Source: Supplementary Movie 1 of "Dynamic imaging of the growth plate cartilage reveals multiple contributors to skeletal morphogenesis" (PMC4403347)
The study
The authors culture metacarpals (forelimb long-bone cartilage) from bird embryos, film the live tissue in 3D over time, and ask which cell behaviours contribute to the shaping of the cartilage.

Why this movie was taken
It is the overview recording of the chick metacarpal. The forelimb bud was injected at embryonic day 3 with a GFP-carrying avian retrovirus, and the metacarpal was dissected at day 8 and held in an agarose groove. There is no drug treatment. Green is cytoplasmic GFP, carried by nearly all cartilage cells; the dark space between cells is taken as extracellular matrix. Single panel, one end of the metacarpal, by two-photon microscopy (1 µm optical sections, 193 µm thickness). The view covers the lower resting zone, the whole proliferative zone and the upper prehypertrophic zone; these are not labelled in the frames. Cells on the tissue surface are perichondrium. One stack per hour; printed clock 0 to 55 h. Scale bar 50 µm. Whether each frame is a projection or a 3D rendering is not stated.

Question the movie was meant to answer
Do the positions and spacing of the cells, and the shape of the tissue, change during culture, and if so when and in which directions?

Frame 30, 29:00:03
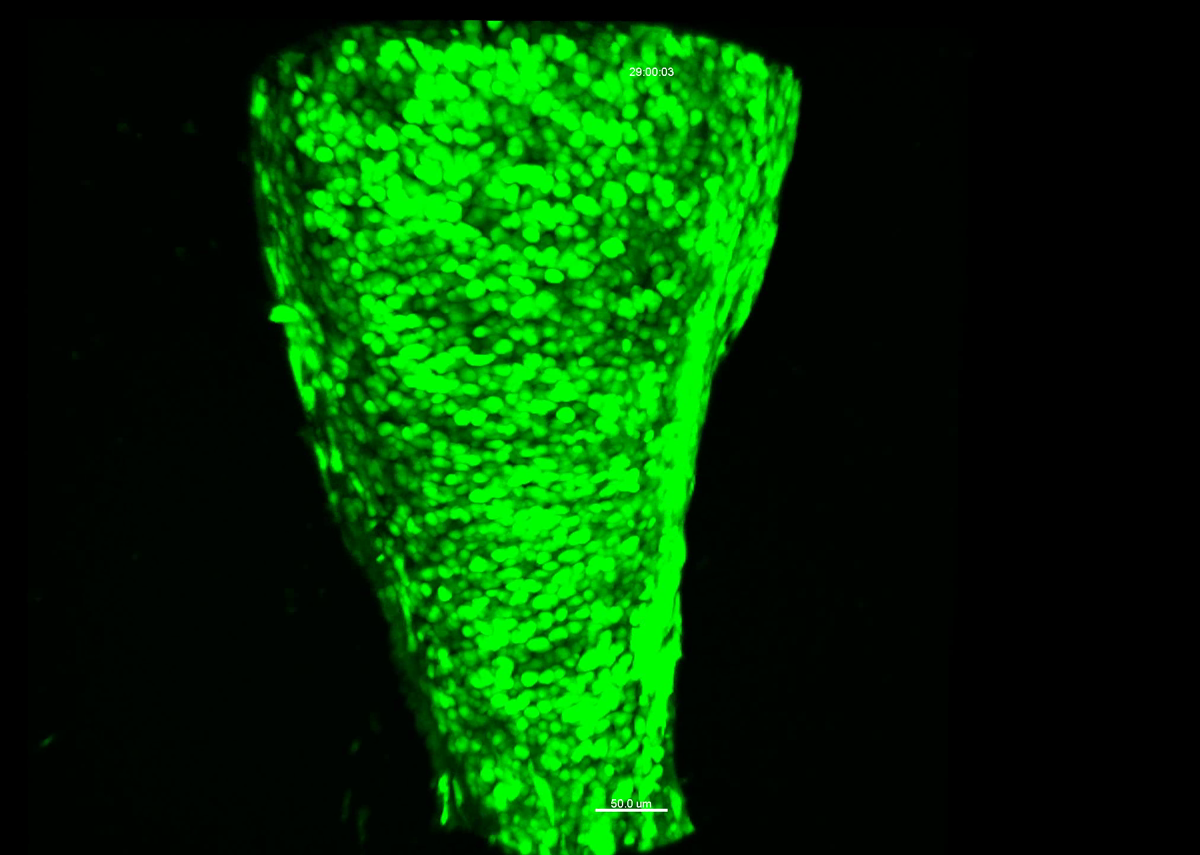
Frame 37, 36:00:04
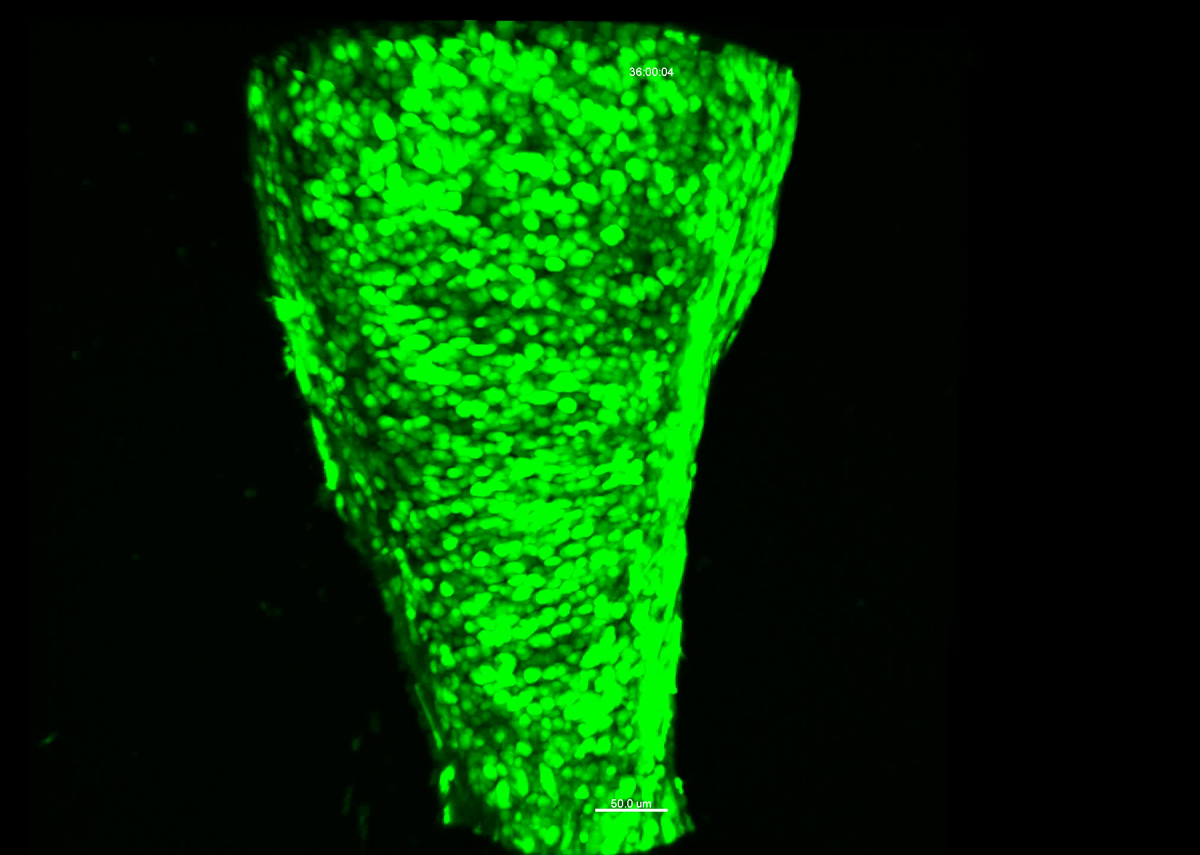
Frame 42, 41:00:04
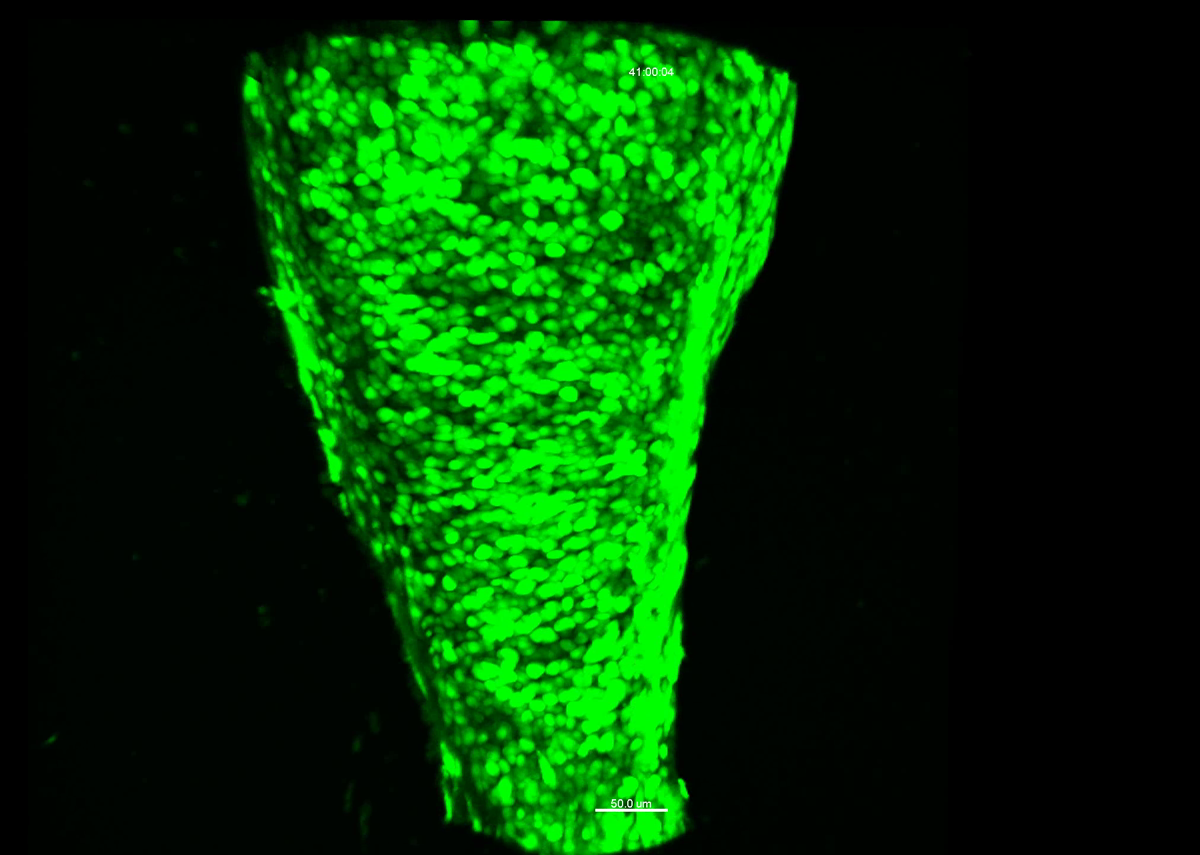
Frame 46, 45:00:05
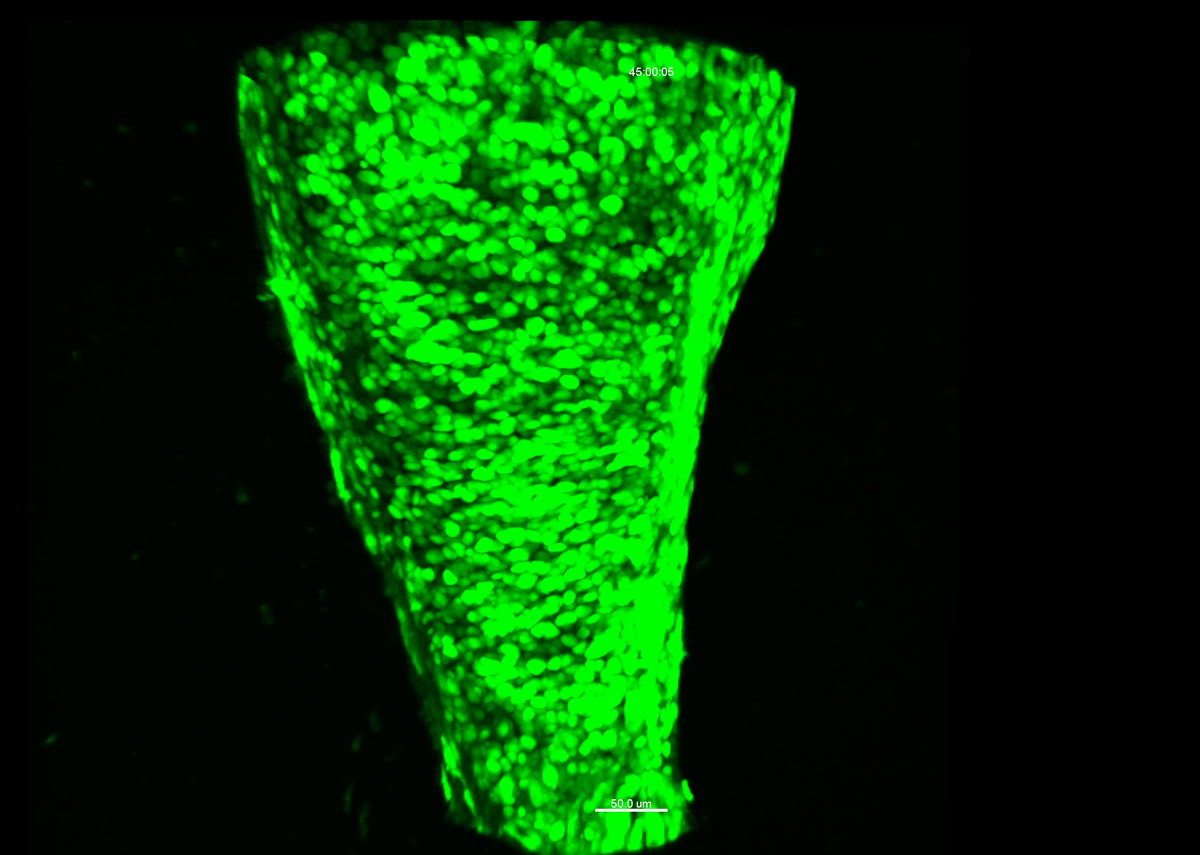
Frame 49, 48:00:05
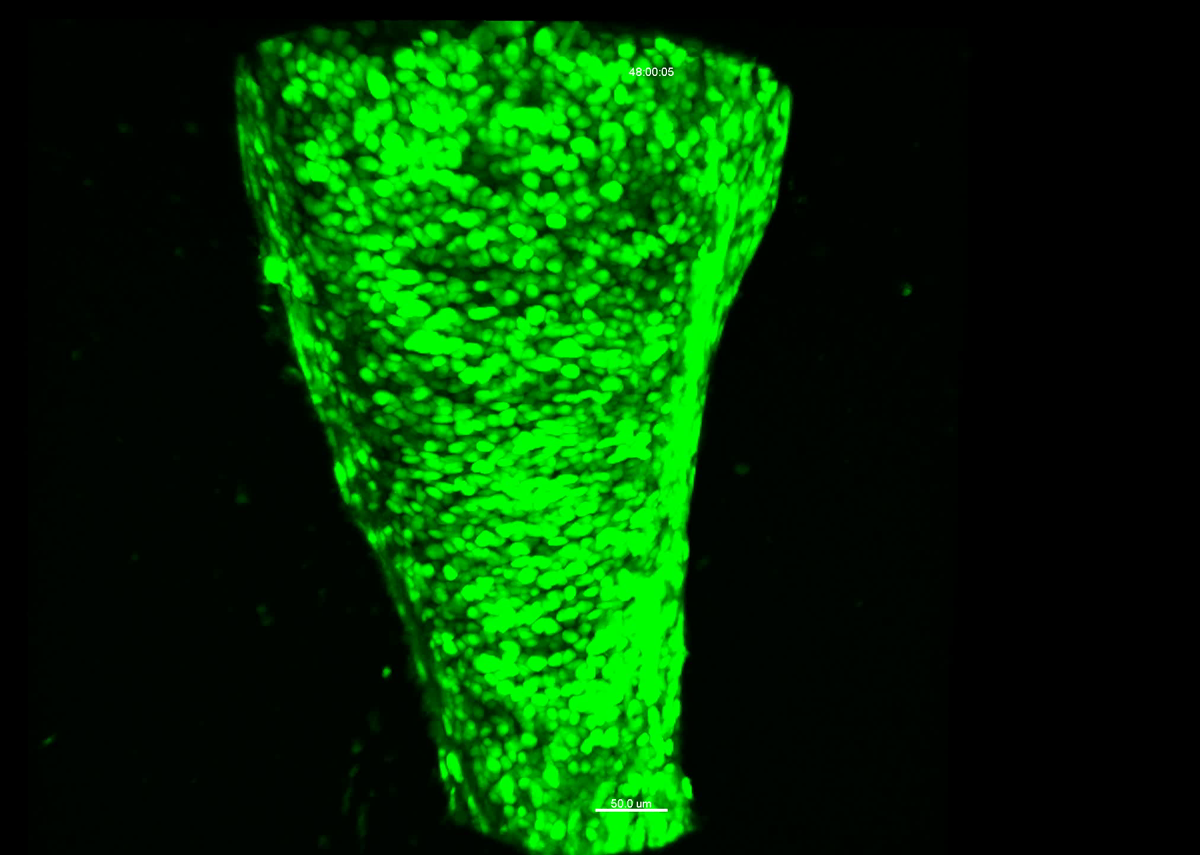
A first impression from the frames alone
Elongation speeds up again late in culture after nearly stopping. Seen: distances between recognisable chondrocytes grow fast early, reach a minimum near 28-30 h, then grow progressively faster to 55 h, mostly in the shaft. Established: explants often swell after dissection, and long imaging usually slows growth. Inference: neither explains a steady acceleration. Cells may restore matrix synthesis or begin synchronous enlargement, cross a size threshold, or be freed from a mechanical restraint (perichondrium, groove). The two growth phases may have different mechanisms, passive swelling first and cell-driven growth later.

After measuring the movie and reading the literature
Cultured bone cartilage stalls, then grows again
One chick hand-bone cartilage growing in a dish lengthened quickly at first, almost stopped about 28 hours into filming, and then sped up until filming ended; one quail bone filmed by the same group also dipped and recovered, but after only about 5 hours.

What cannot be tested comes first: there is no second chick explant, no record of temperature or medium, and no measure of swelling or matrix synthesis. The cause stays open.

The observation itself is real in the one chick explant. Measured as relative movement of tissue patches, which removes drift, the cartilage lengthens at about 1.25 %/h for six hours, falls to 0.17 %/h around 25-30 h with its minimum at 28 h, then climbs to about 0.9 %/h by 50-55 h. Two further movies of this explant, one a section, give the same curve, as does relinking the authors' cell spots. The clock is regular and no frame is repeated. Re-acceleration is not mainly in the shaft: it occurs in 5 of 5 zones.

One quail explant also dips and recovers, by spots from 1.37 to 0.06 and back to about 0.9 % per step; patch tracking gives a shallower dip. Two of two explants thus show the pattern, but at 5 and 28 h, which suggests culture history or conditions. Species and imaging mode differ too.

In the chick, early strain is nearly isotropic and late strain mainly axial inside the tissue (transverse/axial 0.8 against 0.3-0.4). Three results weaken this contrast: the early ratio falls within about ten hours, the surface view returns to about 0.6 at the end, and quail early strain is already axial. Early swelling is therefore a possibility only.

A general slowdown is not excluded. Four divisions appear while strain is falling, but only one inside the trough, and fine tissue change fell alongside strain. Cell enlargement as driver is disfavoured because published axial cell length rises during the stall and not afterwards, although transverse length and cell volume do rise late.

Unfilmed bones lengthen by roughly a third in 24 h, while the filmed bone took 55 h for 31 %. My preferred account, at about 45 %, is temporary depression after explantation and mounting, followed by recovery. Against it, filmed growth began at the unfilmed rate.

The paper already plots the curve in Figs 2c, 3b, 4f, 4g and S3c, and the quail dip in S3f, but its text discusses only two phases divided at 10 h and constant relative speed. S5c was not viewed. The nearest other paper opened, on mouse ulna, lasts 18 h and reports linear growth. What is left is a caution: early and late matrix gain should not be pooled as deposition without swelling and culture controls.

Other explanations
1) Dish-wide drift (temperature, osmolarity, pH, gas), about 25 %. For: smooth, whole-tissue, different times in two explants; patch decorrelation fell with strain (core about 20 to 7, right edge about 25 to 9, left edge 12 to 8, x10^-3), and left-edge activity rose to 15-19 late. Against, weakly: 4 divisions appear between 14 and 19 h while strain is falling, and only 1 between 24 and 29 h inside the trough (authors' spots, by eye). No logs exist. 2) Autocrine conditioning of serum-free medium, about 10 %: a mouse metatarsal protocol advises no change before day 5, suggesting released factors; untested. 3) Release from groove or perichondrium, about 10 %. For: late left-edge activity. Against: gradual, step-free rise in 5 of 5 zones. 4) Synchronous cell enlargement, about 5 %. Against: published axial cell length rises at 10-30 h and then is flat or falling (Fig 4f); my local cell fraction 0.475 to 0.498 and axial texture width 3.89 to 3.84 px hardly change from frame 31 to 56. For: transverse cell length and white voxels rise late in Fig 4e,f. 5) Tilt or display artefact, about 3 %: three views agree; published z shifts of about 10 um change apparent length by far less than the 14 log-% late elongation. 6) Unequal real intervals, about 2 %: would not change the transverse/axial ratio.

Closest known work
PMC4403347 (source, opened): nearest; same explant and the same curve plotted. What is left: naming the stall and re-acceleration, a zone-by-zone strain rate, and the transverse/axial ratio over time. PMC6037772 (opened, passages): two-photon filming of fetal mouse ulna for 18 h, growth called linear; same approach, too short for a late phase. PMC5634781 (opened, passages): chick metacarpals in the same kind of dish for 12-16 h, cell pivoting; no elongation rate over time in the passages read. PMC5226350 (opened, passages): mouse metatarsals measured daily or less often, warning against early medium change; no hourly rate. PMC4383569 (not opened, listing only): E11 chick femur culture for 10 days. Swelling after excision and recovery of explant synthesis are established knowledge recalled, not a tested match; my searches found no direct paper on embryonic rudiments.

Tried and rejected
Whole-frame shift as growth measure: mixes drift and strain. First clock crop missed the clock, repeated. Debris as fixed landmark: it drifts about 35 px in y over the first 12 h, so only relative strain was used. Quail patch tracking: residual 1.5 px, step-1 value 0.53 against 1.37 by spots; both show the dip, depth uncertain. Red-spot counts as division count: detection incomplete, replaced by eye on eight frames. Spot-based transverse strain: too noisy (-0.55 to 0.94 after 13 h). Decorrelation as activity clock: contains noise, and fell in core and edges, so it does not exclude a general slowdown. GFP cell fraction: brightness and saturation vary; weak.

